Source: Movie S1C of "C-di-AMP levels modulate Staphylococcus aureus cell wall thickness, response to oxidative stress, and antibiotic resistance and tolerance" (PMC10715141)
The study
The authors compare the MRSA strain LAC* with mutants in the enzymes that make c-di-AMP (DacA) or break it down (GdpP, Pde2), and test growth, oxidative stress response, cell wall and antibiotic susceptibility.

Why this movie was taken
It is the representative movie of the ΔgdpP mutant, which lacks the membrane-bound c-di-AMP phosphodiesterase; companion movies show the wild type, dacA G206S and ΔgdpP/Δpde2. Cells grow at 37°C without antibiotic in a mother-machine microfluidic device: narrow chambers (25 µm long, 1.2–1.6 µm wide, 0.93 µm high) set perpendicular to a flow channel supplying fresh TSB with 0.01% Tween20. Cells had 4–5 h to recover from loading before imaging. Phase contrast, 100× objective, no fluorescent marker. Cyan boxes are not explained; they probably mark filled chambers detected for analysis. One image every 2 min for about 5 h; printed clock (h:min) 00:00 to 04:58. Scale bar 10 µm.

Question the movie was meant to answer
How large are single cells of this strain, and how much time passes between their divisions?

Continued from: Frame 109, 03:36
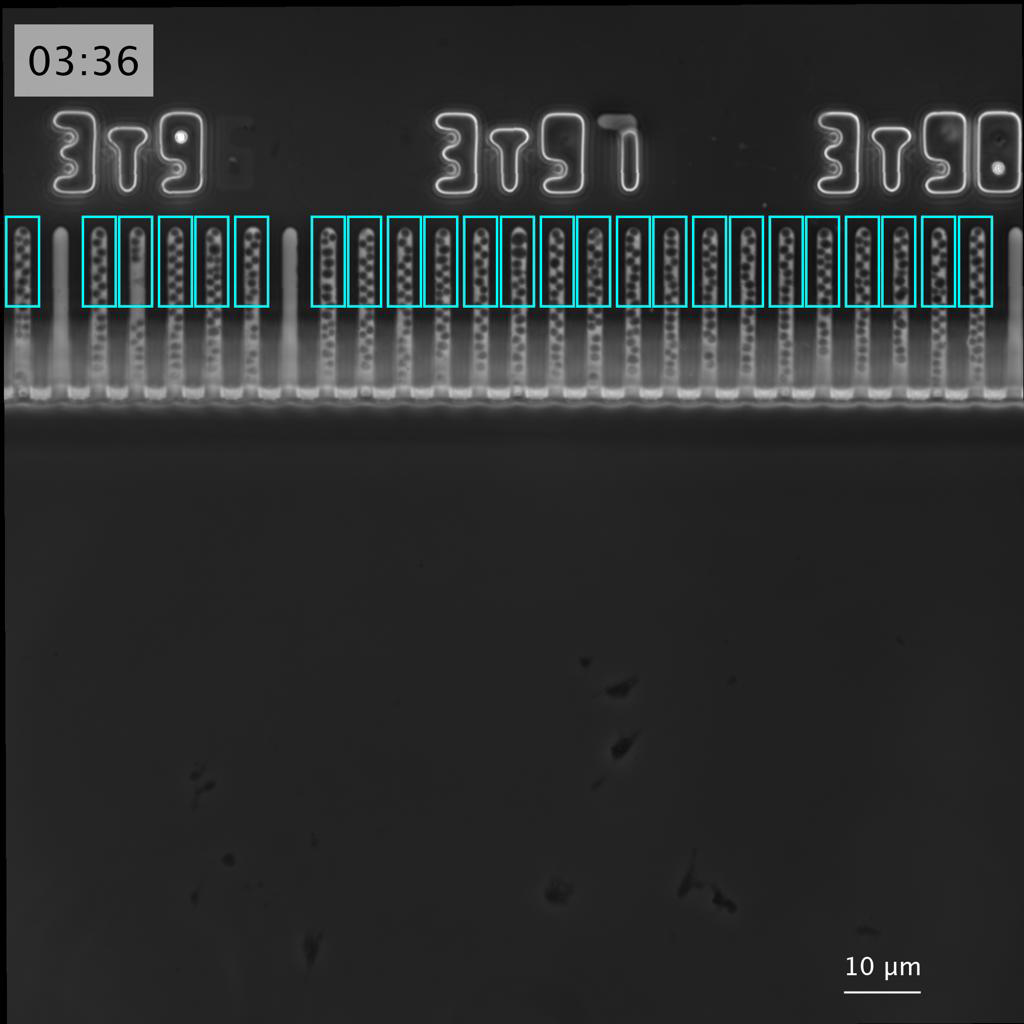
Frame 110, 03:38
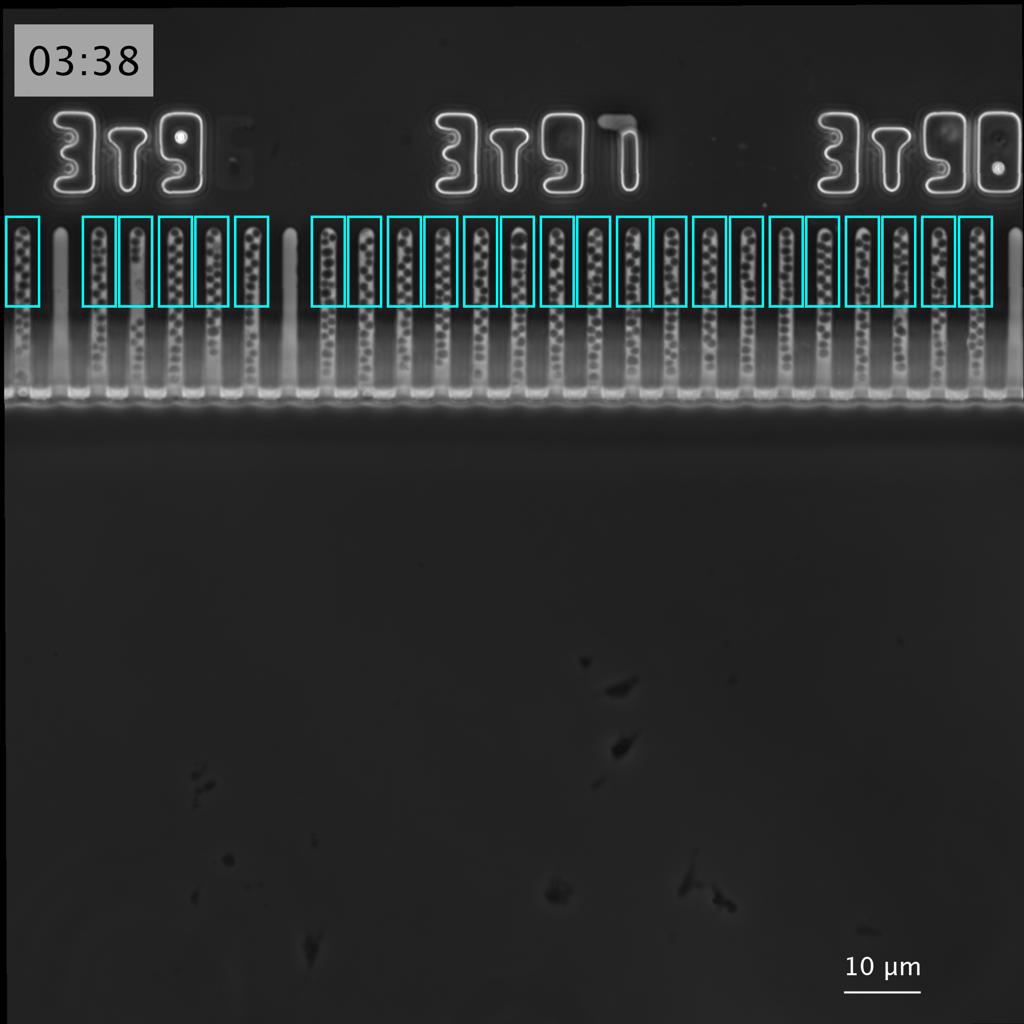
The ΔgdpP mutant mostly repeats its local shedding and repacking in these two minutes. In the left-hand chamber two places toward the middle from the deep gap, the column now ends about 3 µm further in. Its inner cells also change: large, dark cells near the closed end are no longer distinct, and smaller cells lie around their former places. Completed septa and splits would explain that, and this is how divisions look in other chambers, but repacking and slightly soft focus here leave the daughters unmatched. Nearby, another column loses its outermost cell, while a neighbour reaches about 1 µm closer to its mouth.

The deep gap stays open, with its few survivors barely changed. The faint material in it persists but has moved slightly, so it is loose, as the empty wall of a lysed cell would be. The two large cells at the central closed end still span their chamber and have not split again. The empty chambers remain empty, and most other cells look intact.

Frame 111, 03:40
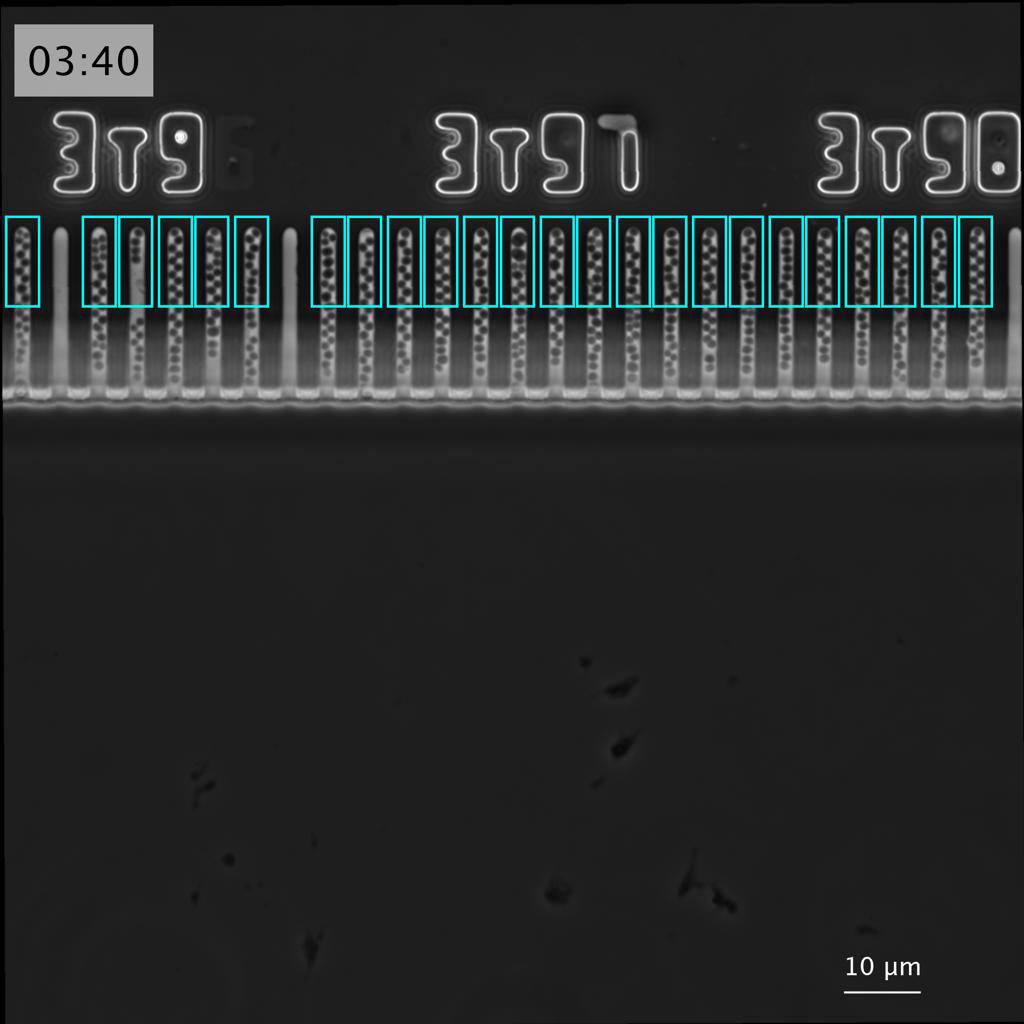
The ΔgdpP mutant has divided at one closed end, while elsewhere its cells mostly reshuffle. In the left-hand chamber beside the one with the deep gap, the closed-end cell and several behind it are single at 03:38 and lie as pairs of smaller cells at 03:40. The closed-end cell there had last split at about 03:14, so its cycle took about 26 minutes. The column does not lengthen, which does not count against division: splitting partitions existing volume, whereas growth between divisions adds it. Neighbours splitting in the same step suggest that they descend from recent common ancestors.

In the deep-gap chamber, the few closed-end cells and the inner edge of the outer block hold nearly still, while the block's outermost cells lie slightly nearer the mouth, probably by loosening. The faint remnant persists between them. Near the middle of the row, some columns end a cell or two deeper and others slightly further out, so shedding and sliding remain local.

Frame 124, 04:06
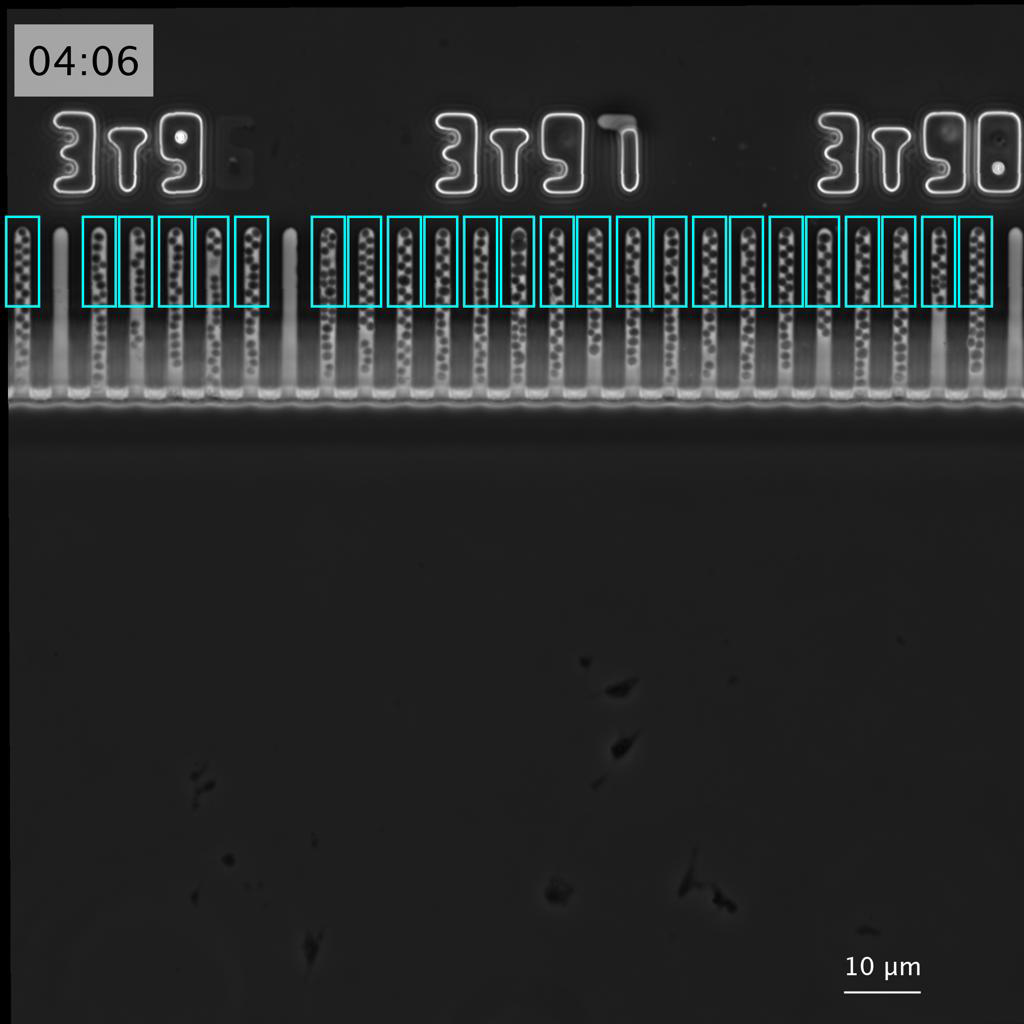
The ΔgdpP mutant's deep survivors now reseed the left-hand chamber with the deep gap. Its outer block is mostly gone by 03:48, probably shed. The four closed-end cells split between about 03:48 and 03:54 into eight, which then enlarge in place, so the group spreads from about 4.5 µm at 03:40 to roughly 10 µm at 04:06, with a few cells beyond. One cycle of about 26 minutes predicts just this doubling. The faint remnant is no longer distinct.

At the central closed end the two large, chamber-wide cells each divide between about 03:56 and 04:06. There are now four, each about 1.7 µm wide, some 50 minutes after the first split, twice the ordinary cycle. The swollen state is therefore passed to daughters and granddaughters, while cells of ordinary size beside them, and at two other closed ends at 03:52–03:54, keep dividing.

In a left-hand chamber two closed-end cells become four at about 03:54–03:56, next to a pale remnant. Near the right edge, a column loses its outer half between 03:52 and 03:58 and stays short to 04:06, although some growth must be taken up by packing. The empty chambers remain empty.

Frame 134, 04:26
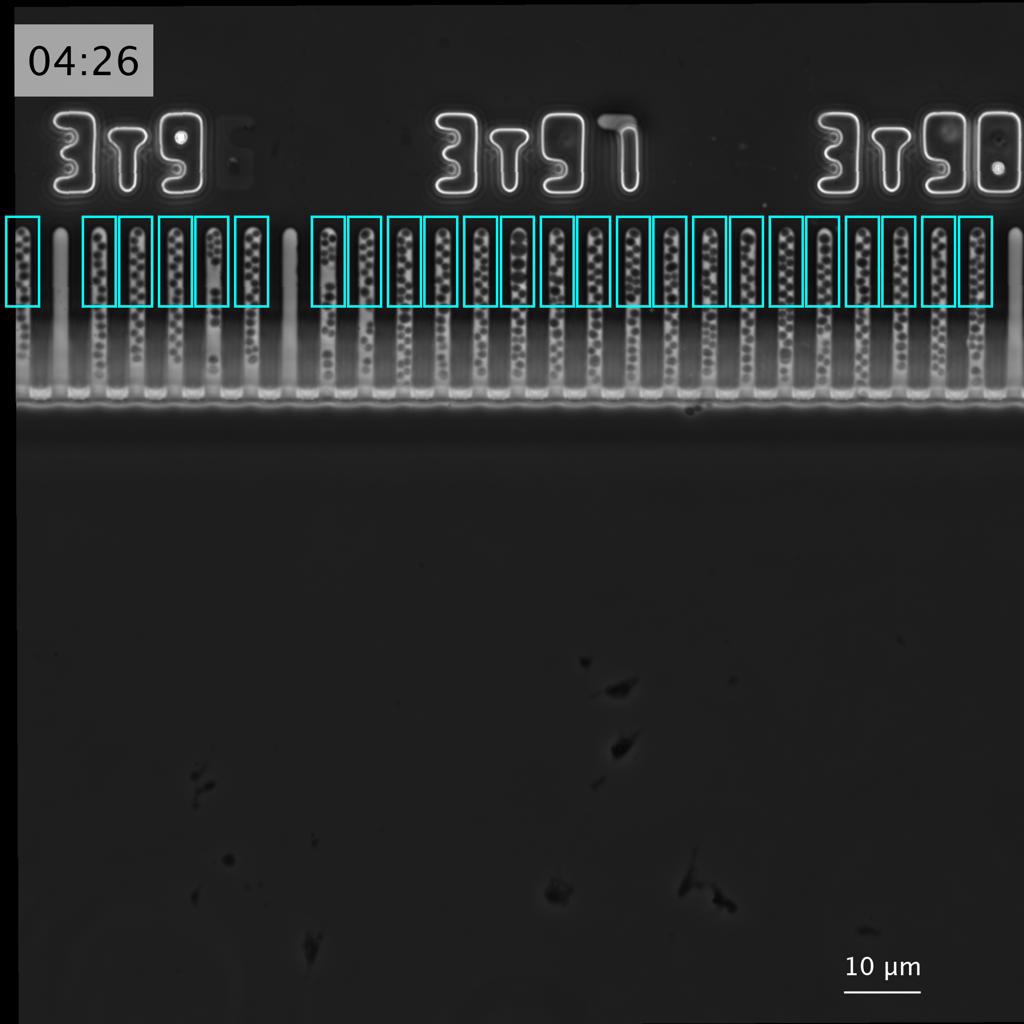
The ΔgdpP mutant's survivors complete a regrowth cycle that division explains. In the left-hand chamber that had the deep gap, the closed-end group, about 10 µm long at 04:06, divides in a wave at about 04:14–04:22 and is a tight zigzag of roughly 17 µm by 04:26. Its closed-end cell, born at 03:52, splits at about 04:18, 26 minutes later. Twenty minutes allows about 70% growth, so little rejoining is needed. Near the right edge, the column cut back at 03:58 stays short to about 04:14 and then lengthens by nearly 80–90%, again mostly growth, released as its cells divide.

Two chambers further along from the regrown one, cells empty out by 04:08 and leave gaps. One or two cells near its mouth persist to 04:26, so flow does not sweep away every loose cell. Its four closed-end cells, born at 03:54–03:56, enlarge undisturbed and split one after another between 04:22 and 04:26, cycles of roughly 26–32 minutes.

Near the middle, the four chamber-wide cells have not divided again. The empty chambers stay empty.

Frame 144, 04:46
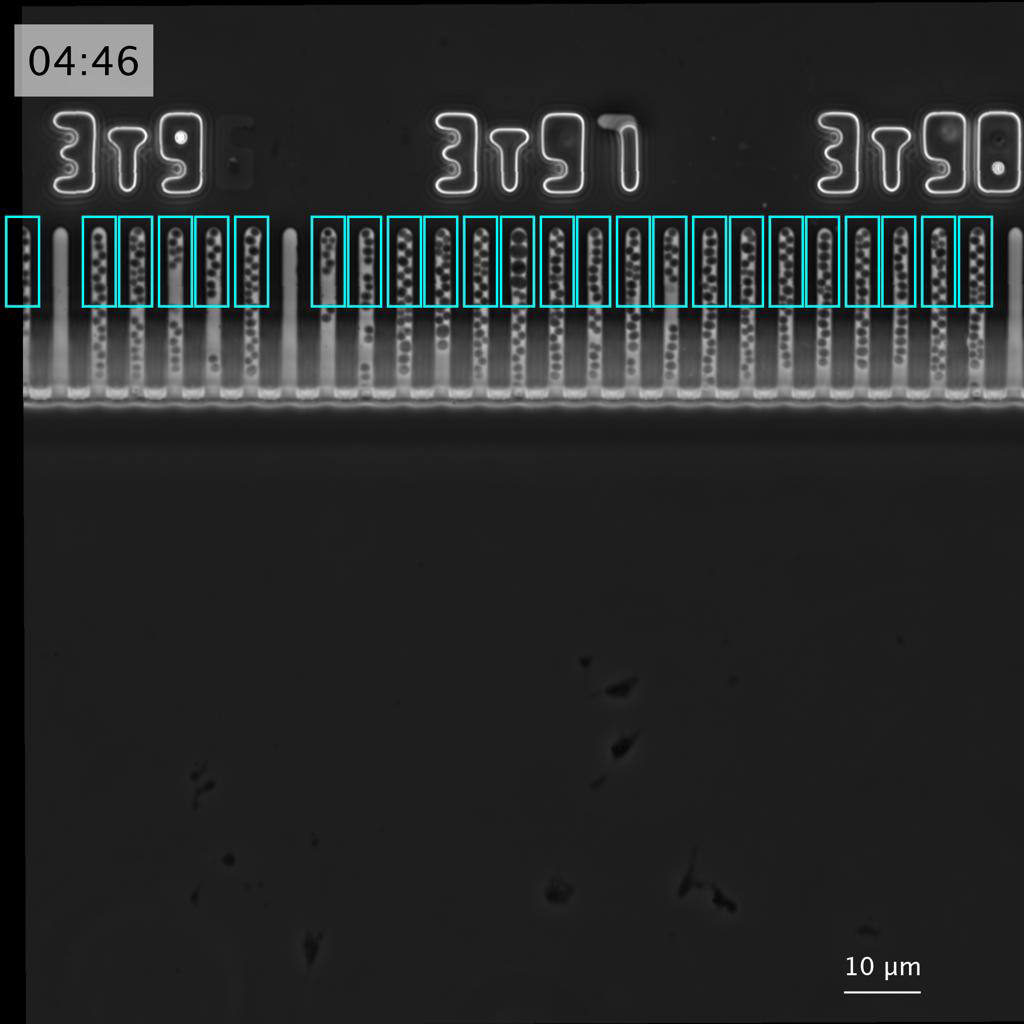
The ΔgdpP mutant again sheds and reseeds in different chambers at once. In the left-hand chamber where one or two outer cells had persisted, the stranded large cells in mid-chamber split at about 04:32, but most of their daughters are gone by 04:42. One pair slides inward and comes to lie just outside the closed-end group by 04:40, and another pair stays near the mouth. The eight closed-end cells born at about 04:22–04:28 enlarge without loss. In its neighbour, a gap opens by 04:36 and widens to about 5 µm, with cells on both sides; growth of the survivors would narrow it, so the outer block probably slid outward or lost cells. A similar gap opens right of the middle.

Beside the second empty chamber, most outer cells vanish only between 04:42 and 04:46, an abrupt loss that fits removal by flow.

Near the middle, the same four large cells stay at one closed end, each about 1.8–2 µm wide and filling the chamber. They have not split since about 04:06, while ordinary cells outside them have, which fits a slow, swollen lineage. In another central chamber a round cell about 2 µm across sits in mid-column.

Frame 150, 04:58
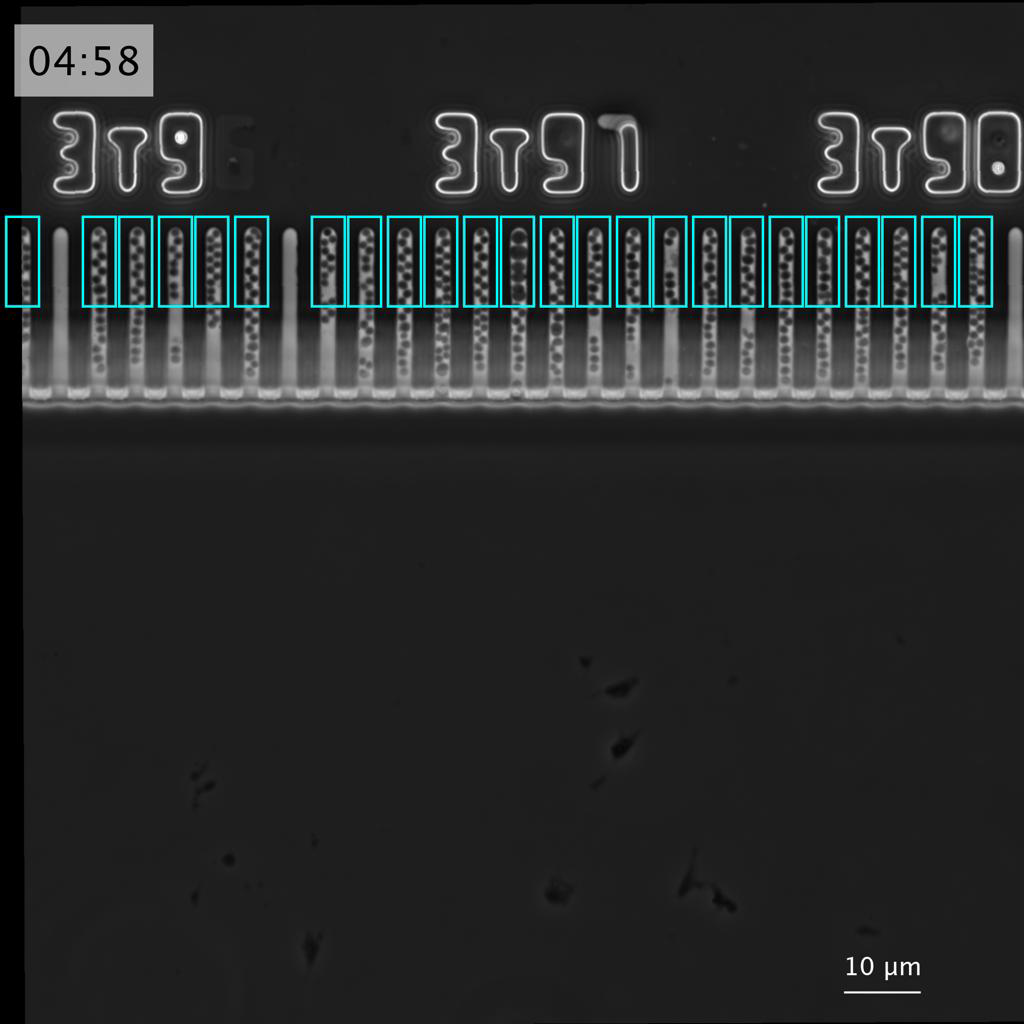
The ΔgdpP mutant ends the movie still growing, shedding and reseeding, with only isolated lysis. In the left-hand chamber with eight undisturbed closed-end cells, born at about 04:22–04:28, most split between 04:50 and 04:58, completing a last cycle of about 28–32 minutes. Its neighbour's inner group also spreads back into its gap, from about 6 to 10 µm. Beside the second empty chamber, the inner group lengthens by only 1–2 µm and a small separate block stays outside it.

Right of the middle, the outer block beyond the earlier gap is mostly gone by 04:58, and a short cluster has slid outward from one or two closed-end cells. Near the right edge, a full column opens a deep gap by 04:56, too abruptly for anything but sliding or loss.

Near the middle, the large cells remain at the closed end. Until 04:52 none had split for about 46 minutes; then one loses its even dark contrast at 04:54 and shows two lobes by 04:58, so it may be dividing or failing. In another central chamber the 2 µm cell moves outward and is gone by 04:58.

Across the movie, 39 successive closed-end splits in five chambers are 22–34 minutes apart, about 26 on average.

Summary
The *S. aureus* ΔgdpP mutant grows and divides steadily in narrow chambers fed with fresh broth. Without GdpP it should hold more c-di-AMP, though nothing here measures it. Its non-motile cocci are pushed by neighbours, jostled and removed by flow at the mouths.

Divisions are visible from the first minutes. A single dark cell is replaced between two frames by two smaller cells, often lying abreast, so columns look striped until the daughters slide into a zigzag. Neighbours often divide within minutes of each other. Columns lose outer cells at different times, and deep survivors reseed them: four cells at 01:14 become eight by 01:20 and sixteen by about 01:56. Empty chambers stay empty, which favours local growth over entry from the channel. Gaps that close within a few minutes mainly reflect sliding.

Most cells are uniform, but a few swell and divide late, and a few probably lyse: a dark cell turns into a pale body at 00:34 and at 03:26, and a broad one fades at 03:18. There is no widespread lysis up to 04:58.

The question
The movie answers both parts. Cell outlines have a median diameter of about 1.1 µm (most 0.9–1.25 µm), with no drift over five hours. Cells at the closed ends keep their place, so successive splits can be timed to within two minutes: 39 intervals in five chambers run from 22 to 34 minutes and average about 26. Activity at the closed ends of 23 chambers repeats at 26–27 minutes. Column length alone would suggest slower growth, because cells leave and pack two abreast.

Measured the same way, the companion wild-type movie gives a median of about 1.27 µm and a similar repeat of about 26 minutes. The mutant thus looks about 14% smaller but not slower. This is one movie per strain, and the diameter depends on focus and threshold; a reduction of 13–22% is known from batch cultures (PMC3164647).

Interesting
1. At one central closed end, a cell about 1.6 µm wide at 02:54 splits at about 03:06–03:10, and its two daughters split at about 03:56–04:06, giving four chamber-wide cells (1.8–2 µm) that stay whole until at least 04:52. Their cycle is near 50 minutes, about twice the ordinary one, beside normal cells. Large size and slow division seem to be inherited, perhaps from a mutation or a lasting envelope defect, or kept by confinement. Confidence in the lineage is high; for any cause it is low. In other work, *gdpP* mutants accumulate non-dividing cells with misplaced penicillin-binding proteins (PMC13532199). Recovering such cells, with septal dyes, would test this.

2. Pale bodies appear where dark cells were, and columns break there (03:24–03:26, 03:16–03:18). Lysis of single cells may free the block outside them. Confidence is moderate, since phase contrast alone reports it. A membrane-impermeant dye would test it.

3. Neighbours divide within minutes of each other (00:16–00:24, 03:02–03:06, 04:22–04:26). Sisters probably inherit similar cycle lengths, so synchrony fades over generations. Confidence in the clustering is high. Tracking whole families would show how fast it decays, and whether GdpP matters.

